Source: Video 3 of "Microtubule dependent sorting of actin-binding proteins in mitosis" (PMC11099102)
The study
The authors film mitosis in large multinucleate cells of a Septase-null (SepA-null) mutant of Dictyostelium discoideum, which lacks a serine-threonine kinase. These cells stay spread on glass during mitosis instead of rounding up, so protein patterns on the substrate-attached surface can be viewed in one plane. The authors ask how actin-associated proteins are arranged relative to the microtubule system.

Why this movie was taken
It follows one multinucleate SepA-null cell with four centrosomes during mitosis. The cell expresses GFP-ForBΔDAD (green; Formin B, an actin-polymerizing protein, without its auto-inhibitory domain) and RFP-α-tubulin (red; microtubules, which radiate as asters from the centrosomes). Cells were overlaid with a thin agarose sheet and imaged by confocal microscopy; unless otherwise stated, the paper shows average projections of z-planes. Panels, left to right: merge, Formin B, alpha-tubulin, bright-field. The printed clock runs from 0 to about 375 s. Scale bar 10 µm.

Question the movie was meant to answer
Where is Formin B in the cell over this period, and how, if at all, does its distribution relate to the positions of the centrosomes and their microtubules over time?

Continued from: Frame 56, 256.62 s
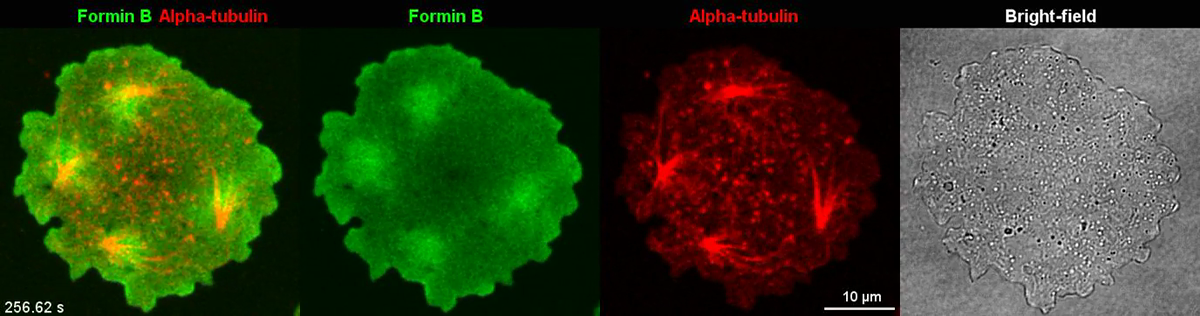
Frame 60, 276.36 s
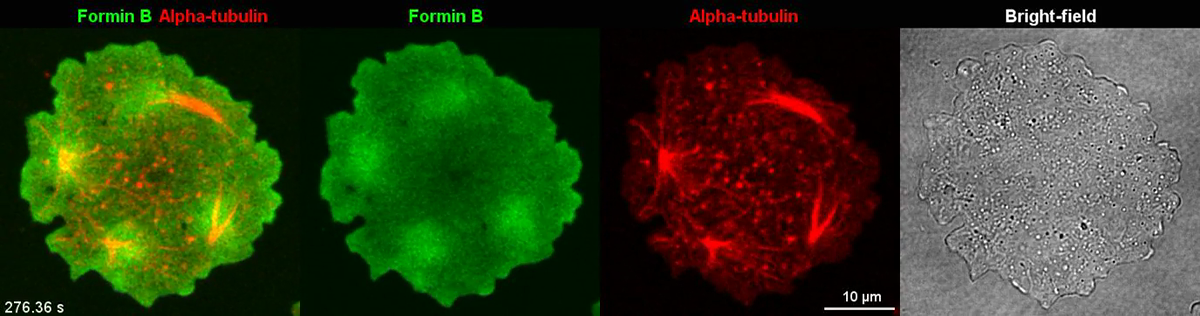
The upper aster makes its fastest run so far, about 8-12 µm along the margin in 20 s (the centrosome is hard to pinpoint), and outruns its Formin B. The domain fades and shifts only about 4 µm the same way, leaving it 8-9 µm behind the aster's leading end, and no dense patch has formed at the new site. The run follows the direction its longest microtubules pointed 20 s earlier. The aster is now a curved, comet-like bundle with its loose ends trailing. Cortical pulling at the front could draw it out like this, but in interphase Dictyostelium cells with impaired dynein, centrosomes lead similar comets that are at least partly pushed by their trailing microtubules [PMC5946106], so a brief loss of cortical anchorage is just as plausible. Formin B doesn't coat this very dense bundle, again arguing against microtubule binding.

The slower asters show the opposite. The bottom centrosome nearly stops, and its patch closes slightly, to about 2 µm. The left aster shifts about 2 µm back under its broad domain, so there the centrosome, not Formin B, closes the gap. The right aster slows to 2-3 µm and its patch follows, but still sits 2-3 µm behind, between the V's arms.

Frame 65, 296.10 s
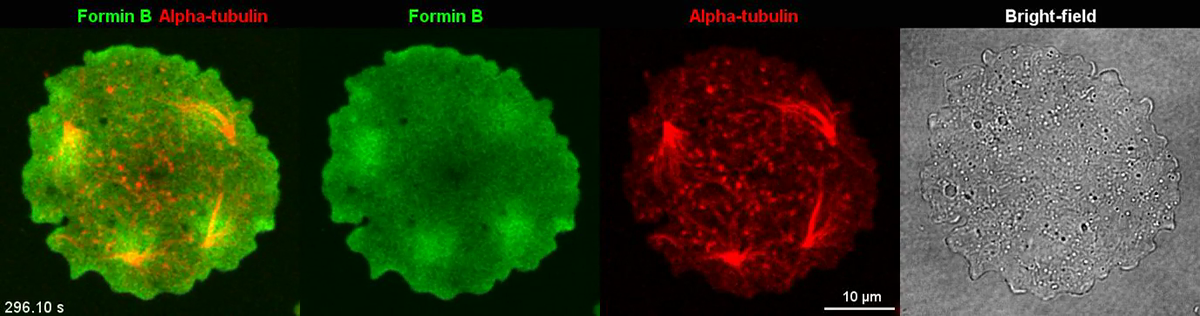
The upper aster's Formin B is now being replaced along the aster's path. Its old site dims almost to background, while a faint, broad patch appears on the way to the new position, still about 4 µm behind. The aster keeps moving along the margin by 3-4 µm, and its microtubules loosen into several strands converging on the leading end, which makes that end the likely centrosome but doesn't separate pulling from pushing.

The left aster, slow until now, runs about 4 µm along the margin. Its microtubules sweep back into a fan, and its Formin B stretches after it but lies 2-3 µm behind. The bottom aster moves about 3 µm, yet its patch follows to within 1-2 µm, weaker than before.

The right aster is the exception: its centrosome moves only about 1 µm, but its patch stays about 2 µm away, so 20 s of near rest doesn't always re-centre a domain. One arm of its V thins markedly while the patch remains, further evidence that Formin B isn't held by individual bundles.

The cell centre, which no aster occupies, is changing too. A spot that has been losing Formin B since about 237 s now holds less than half the tubulin of its surroundings as well.

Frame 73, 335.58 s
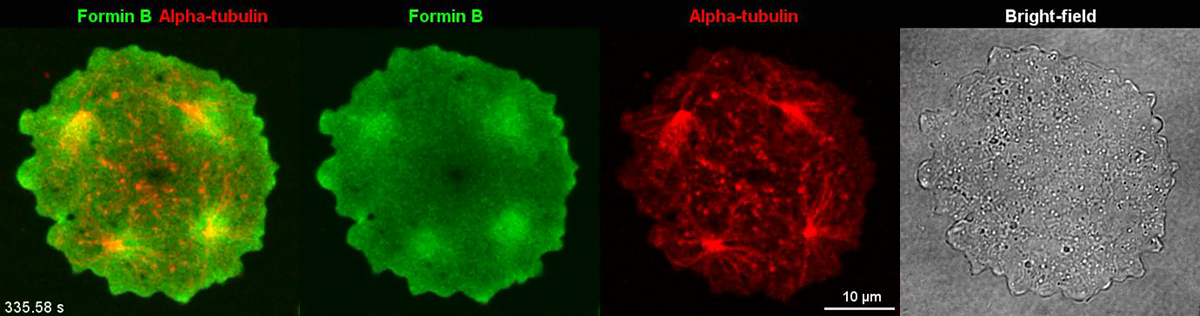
Two centrosomes reverse course and return to their Formin B domains. The right aster moves about 3 µm back by 315.84 s, then only about 1 µm. Its V opens into a radial aster, and by 335.58 s it sits almost central in a dense, round patch. Here the centrosome closes most of the gap itself, so re-centring isn't always Formin B catching up.

The upper aster backs up 1-2 µm, then 5 µm, crossing the Formin B rebuilding in its wake. That patch condenses but ends up about 2-3 µm behind, on the new trailing side, which argues against the domain trapping the centrosome. Both asters travel toward bundles that had trailed, so those bundles can also lead; probably the balance of forces on the asters shifts.

The left aster slows and its domain gathers to within 1-2 µm. The bottom aster slows to about 1 µm, and its patch, blurred at 315.84 s, re-forms about 2 µm behind.

The central spot deepens in place until Formin B falls to about a third of the surrounding level, with tubulin equally low. A vacuole, local thinning or an opening cell sheet could each explain it.

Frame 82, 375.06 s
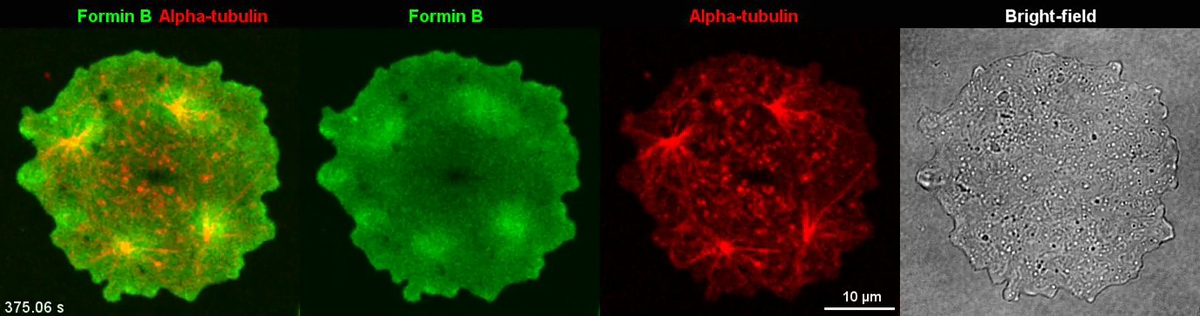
The four centrosomes end the movie still paired with separate Formin B domains, and they show both routes to re-alignment. The upper aster moves 2-3 µm by 355.32 s, then only about 1 µm, and its Formin B stretches toward it and re-forms within 1-2 µm, dimming at its old site: recruitment catching up. The bottom centrosome instead moves about 1 µm back toward its patch, closing the gap itself.

The left aster runs about 4 µm toward the margin and opens from a one-sided brush into a radial star. Its Formin B spreads and dims, then gathers 2-3 µm behind on the interior side. The right aster barely moves and its domain dims slightly but stays nearly centred.

A small Formin B patch without an aster appears at the margin between the left and bottom asters, where a deep cleft has sealed and its trapped pocket shrinks away. It probably belongs to the edge population.

No furrow ingresses from the margin, but the aster-free centre drops to about a quarter of the surrounding Formin B, over roughly 4 by 2.5 µm. In similar cells with four peripheral mitotic complexes, a cleavage furrow can start at the centre and expand as a ring [PMC9016623], so this may be one beginning; bright-field shows no clear hole. Overall, Formin B fits a short-range centrosomal cue read with a delay of about 20 s, not microtubule binding; the cue, and how much actin Formin B makes, aren't shown.

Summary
This SepA-null cell keeps four centrosomes in one flat cytoplasm, and each organises a motile microtubule aster. Formin B forms a separate diffuse domain, 5-6 µm wide, near each centrosome and a second pool along the lobed margin, while the cell middle is low in Formin B. At 0 s two domains are dense and two faint; by 39 s all four are distinct. When a centrosome moves several micrometres in 20 s, its domain falls 2-4 µm behind and often fades. When it slows, Formin B often gathers beside it again, as at the upper aster by 178 s. The bottom domain dissolves by 197 s, condenses by 217 s, spreads by 237 s and condenses by 257 s, which favours release and fresh recruitment over sliding. Other gaps close because the centrosome turns back, as on the right by 316-336 s. What moves the asters isn't shown: their shapes allow cortical pulling, perhaps by dynein, or pushing on trailing microtubules, which is known for comet-like arrays in interphase Dictyostelium cells with impaired dynein [PMC5946106]. No furrow enters from the margin by 375 s, but the aster-free cell centre progressively loses both proteins.

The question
Formin B lies in broad domains around or beside each of the four centrosomes, and along the cell margin, where it is enriched although diffuse tubulin is not. The 79, 138, 178 and 375 s frames show the pairing clearly. Domains follow moving centrosomes with a delay of roughly 20 s: on average a domain lies closer to where its centrosome was one 20 s step earlier (about 1.2 µm) than to where it is now (about 1.7 µm), and after every step longer than 2.5 µm it lies on the trailing side. The match is not perfect; the right domain stayed about 2 µm away while its centrosome moved only about 1 µm (296 s). Formin B doesn't outline microtubules or collect at their far ends. The movie therefore answers location and timing clearly, but mechanism only partly: it shows one cell at 20 s intervals, with a truncated formin and no actin marker.

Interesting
The four centrosomes shift in the same rotational sense. Between 0 and 375 s each ends 32-55 degrees, or about 7-10 µm, clockwise around the cell centre, despite reversals. A persistent tubulin spot near the upper margin turns about 6 degrees the other way, so the whole cell hasn't simply rotated. This could reflect coupled forces on the asters or chance; I'm confident of the displacement, not of coordination. Track many cells, with and without dynein inhibition.

A Formin B patch at 375 s lacks an aster. It brightens from 336 s at the margin between the left and bottom asters, exactly where a deep cleft closes across its mouth by 316 s and the trapped pocket shrinks by 355 s. It is therefore probably an edge structure, perhaps actin assembly where the lips seal, rather than a domain outlasting its centrosome. My confidence is fairly high for the place, moderate for the cause; test with faster imaging plus actin and membrane markers.

The centre of the cell opens a gap in both signals. From about 237 s one fixed spot loses Formin B, down to about a quarter of the surrounding level by 375 s, over roughly 4 by 2.5 µm, with tubulin equally low. In SepA-null cells, four mitotic complexes near the border can leave an aster-free centre where a furrow starts and expands as a ring [PMC9016623], so this may be the start of one. A vacuole or local thinning remain possible, because bright-field shows no clear hole. Test with longer recording, z-stacks, a membrane marker and labelled cortexillin or myosin II.

